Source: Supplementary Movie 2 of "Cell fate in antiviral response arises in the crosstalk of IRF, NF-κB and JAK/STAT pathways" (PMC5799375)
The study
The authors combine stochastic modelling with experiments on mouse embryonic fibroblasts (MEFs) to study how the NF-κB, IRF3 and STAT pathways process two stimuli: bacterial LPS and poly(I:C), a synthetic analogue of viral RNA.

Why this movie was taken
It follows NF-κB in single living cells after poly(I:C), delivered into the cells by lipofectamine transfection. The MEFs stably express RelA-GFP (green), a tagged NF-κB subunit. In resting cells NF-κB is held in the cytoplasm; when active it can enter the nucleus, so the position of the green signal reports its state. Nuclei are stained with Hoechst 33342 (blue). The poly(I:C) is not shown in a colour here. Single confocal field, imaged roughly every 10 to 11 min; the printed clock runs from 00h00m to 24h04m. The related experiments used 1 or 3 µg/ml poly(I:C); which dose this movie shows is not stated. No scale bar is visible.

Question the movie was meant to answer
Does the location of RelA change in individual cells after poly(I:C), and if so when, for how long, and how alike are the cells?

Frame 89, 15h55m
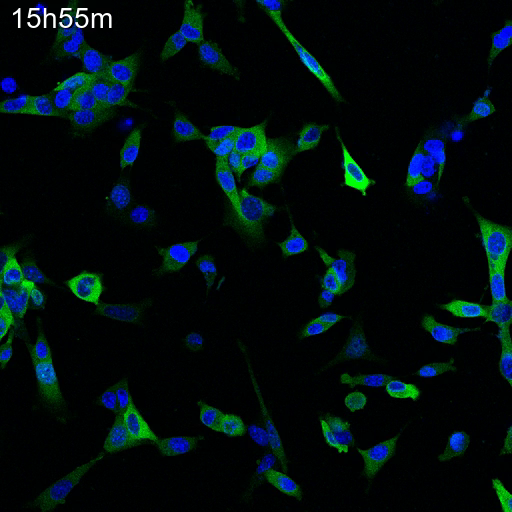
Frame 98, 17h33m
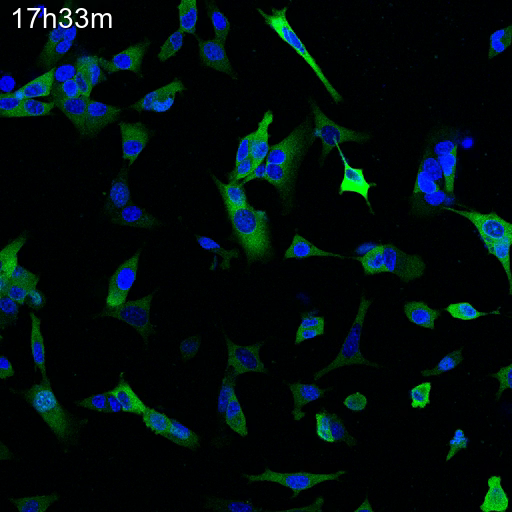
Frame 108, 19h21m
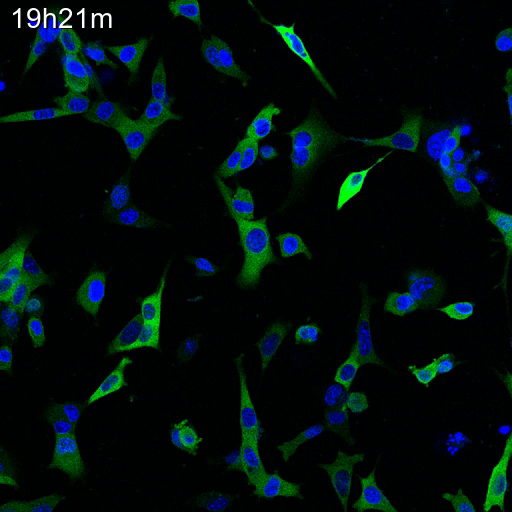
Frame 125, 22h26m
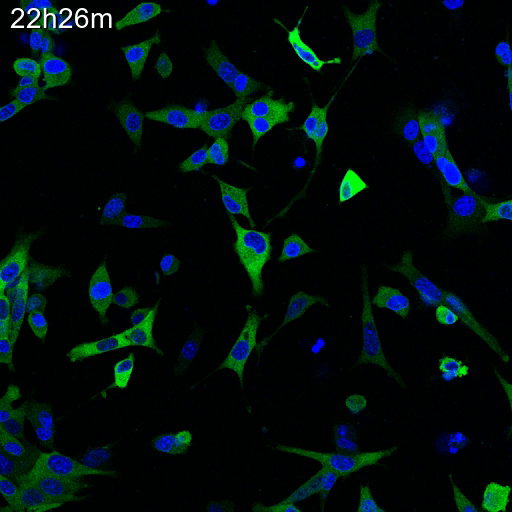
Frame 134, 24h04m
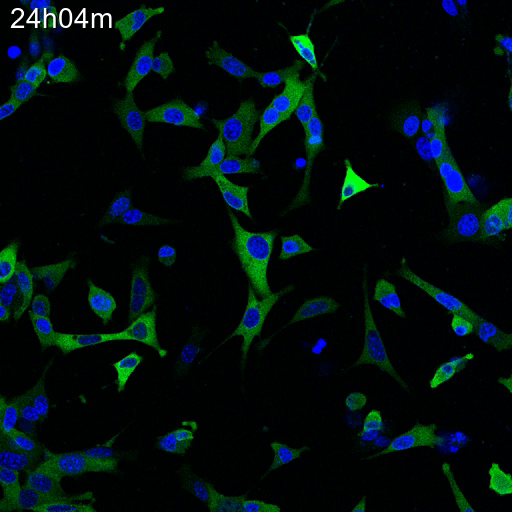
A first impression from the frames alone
A RelA-bearing compact cell becomes a RelA-negative chromatin ball within about 43 minutes. Seen: a small cell with RelA over its nucleus lies free of the group at 19h11m to 19h21m and is rounded and still RelA-positive at 19h54m. By 20h37m a single smooth, Hoechst-bright ball without RelA lies almost at the same place and persists to the end. Inference: this looks like one cell losing its GFP as it dies, a history the summary treated as missing. Abrupt loss of soluble GFP with one condensed nucleus would fit membrane rupture (lytic death or secondary necrosis) as well as apoptosis with protein degradation. From other work, dsRNA can trigger necroptosis through TLR3-TRIF or ZBP1 in competent cells. It may be the small enriched cell of note 18, but crowding prevents proof.

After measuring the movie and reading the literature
A shrinking cell bursts, leaving bare DNA
One small fibroblast rounded up and then lost nearly all its green NF-κB protein between two consecutive pictures, leaving a dense ball of DNA, most likely because its membrane gave way at the end of ordinary apoptosis, although no test in these movies can prove that.

What cannot be tested comes first: there is no membrane-impermeant dye, caspase reporter, necroptosis marker or mock-transfected movie, so membrane rupture, mode of death and cause are inferences about one cell.

The event itself is real and sharper than the reader thought. A small cell beside the upper-central group carries cytoplasmic RelA-GFP at frames 102-103, looks progressively smaller, and from 109 is a round green cell with a darker nucleus. Between 112 and 113, about 11 minutes, 90% of its GFP disappears (15,603 to 1,523) and stays gone. Whole-field green is unchanged, Hoechst rises by at least 45%, the nucleus is in focus, and it later contracts from 183 to 105 pixels. RelA was not enriched in the nucleus in the last 1.8 hours. Limits: the cell is free of neighbours for only two frames before the step, and the ball jumps 13 pixels, so identity is near-certain rather than absolute.

Losing nuclear and cytoplasmic GFP together this fast fits leakage through a broken membrane better than degradation. Single-macrophage imaging shows GFP escaping within minutes of permeabilisation.

Which death was it? I count four GFP-loss deaths in two poly(I:C) movies. In two of four, visible break-up came first: one main-movie cell forms round GFP-filled bodies and chromatin lumps before losing GFP at 116-117, and a Movie 1 cell has fragmented chromatin, though its GFP fades over several frames. A third loses GFP over two intervals, with a bubble that fills with diffuse Hoechst, and is ambiguous. The target shows no fragmentation, and its nuclear area rises from 154 to 183 pixels at the step; both count against a simple apoptotic story. Its rounding and its later contracting chromatin ball favour it. I put apoptosis followed by secondary necrosis at about 65% and primary lytic death, including necroptosis, at about 18%. The LPS movie gave no clear case, but the searches did not work well enough there to count as a control.

The source paper reports the population result: about a quarter of cells apoptotic by 24 h, mostly PI-positive. I found no description of the single-cell sequence in what I read. Progression from apoptosis to lysis is established elsewhere. Nothing new in kind remains, only the timing in one cell, and a practical point: abrupt RelA-GFP loss at a persisting nucleus can signal death rather than RelA leaving the nucleus, so such trajectories deserve checking.

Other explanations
1. Primary lytic death such as necroptosis, about 18%. For: unfragmented nucleus, abrupt GFP loss, nuclear area rising 154 to 183 px at the step; dsRNA-linked necroptosis in sensitised cells (PMC7862295, PMC6197222, abstracts only). Against: the cell rounds without visible cytoplasmic swelling for several frames first; some neighbours are plainly apoptotic. The paper's Tlr3-/- MEFs still die, somewhat less (Supp. Fig. 9e), which neither proves nor excludes it. Untested.
2. Proteolysis of RelA-GFP without rupture, about 7%. Against: 90% lost in about 11 min to a flat floor. No rupture dye, so not excluded.
3. Tracking swap (green cell leaves, ball arrives), about 5%. For: 13-px jump. Against: no second object before or after in the clear gap.
4. Focus or optical change, about 2%. For: Hoechst brightens at the step. Against: nucleus sharp before and after, GFP does not return in 21 frames; the late rise at 132-134 is a neighbour's process touching it.
Other or unknown, about 3%.
Separate from mode: lipofection or imaging stress rather than poly(I:C) as cause cannot be tested; no mock movie.

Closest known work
Nearest: PMC5682879 (opened in passages): single-macrophage time-lapse, precipitous GFP loss starting 4-5 min after Sytox Blue entry. Same readout; differs in cell, trigger (pyroptosis) and in having the dye.
PMC5799375 (source, opened in passages): population Annexin V/PI death of MEFs after poly(I:C); no single-cell rupture timing found.
PMC5216131 (opened in passages): apoptotic cells progress to secondary necrosis through caspase-3-cleaved DFNA5, time-lapse; other cells and triggers.
PMC8720079 (opened in passages): significant dextran loss only once L929 cells are SYTOX-positive in apoptosis-driven secondary necrosis; flow cytometry.
PMC3129316 (opened in passages): cytoplasmic poly(I:C) kills MEFs, FLIP protects; bulk.
PMC7862295, PMC6197222 (abstracts only): poly(I:C) plus sensitisers, apoptosis and necroptosis.
Left as new: only the timing in this one cell, not a new phenomenon.

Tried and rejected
Automated search for one-frame GFP loss at persistent nuclei: 26 hits in this movie, 12 in Movie 1, 19 in LPS. Most of those inspected were nucleus swaps or neighbours moving; three clear events remained, all in the main movie. Raw hits must not be compared between movies.
Search for compact GFP-negative nuclei: 7 tracks in the main movie including the target (start f113), 0 in Movie 1, 47 in LPS. The LPS tracks inspected were ordinary RelA-poor nuclei, and Movie 1's zero missed a case later seen by eye, so neither is a valid control.
Threshold tracking before frame 111 failed by merging with neighbours; the seeded measurement that replaced it gives noisy areas, so shrinkage is not well quantified. Not settled: the cell's history before frame 97 and whether it is the reader's 'note 18' cell.

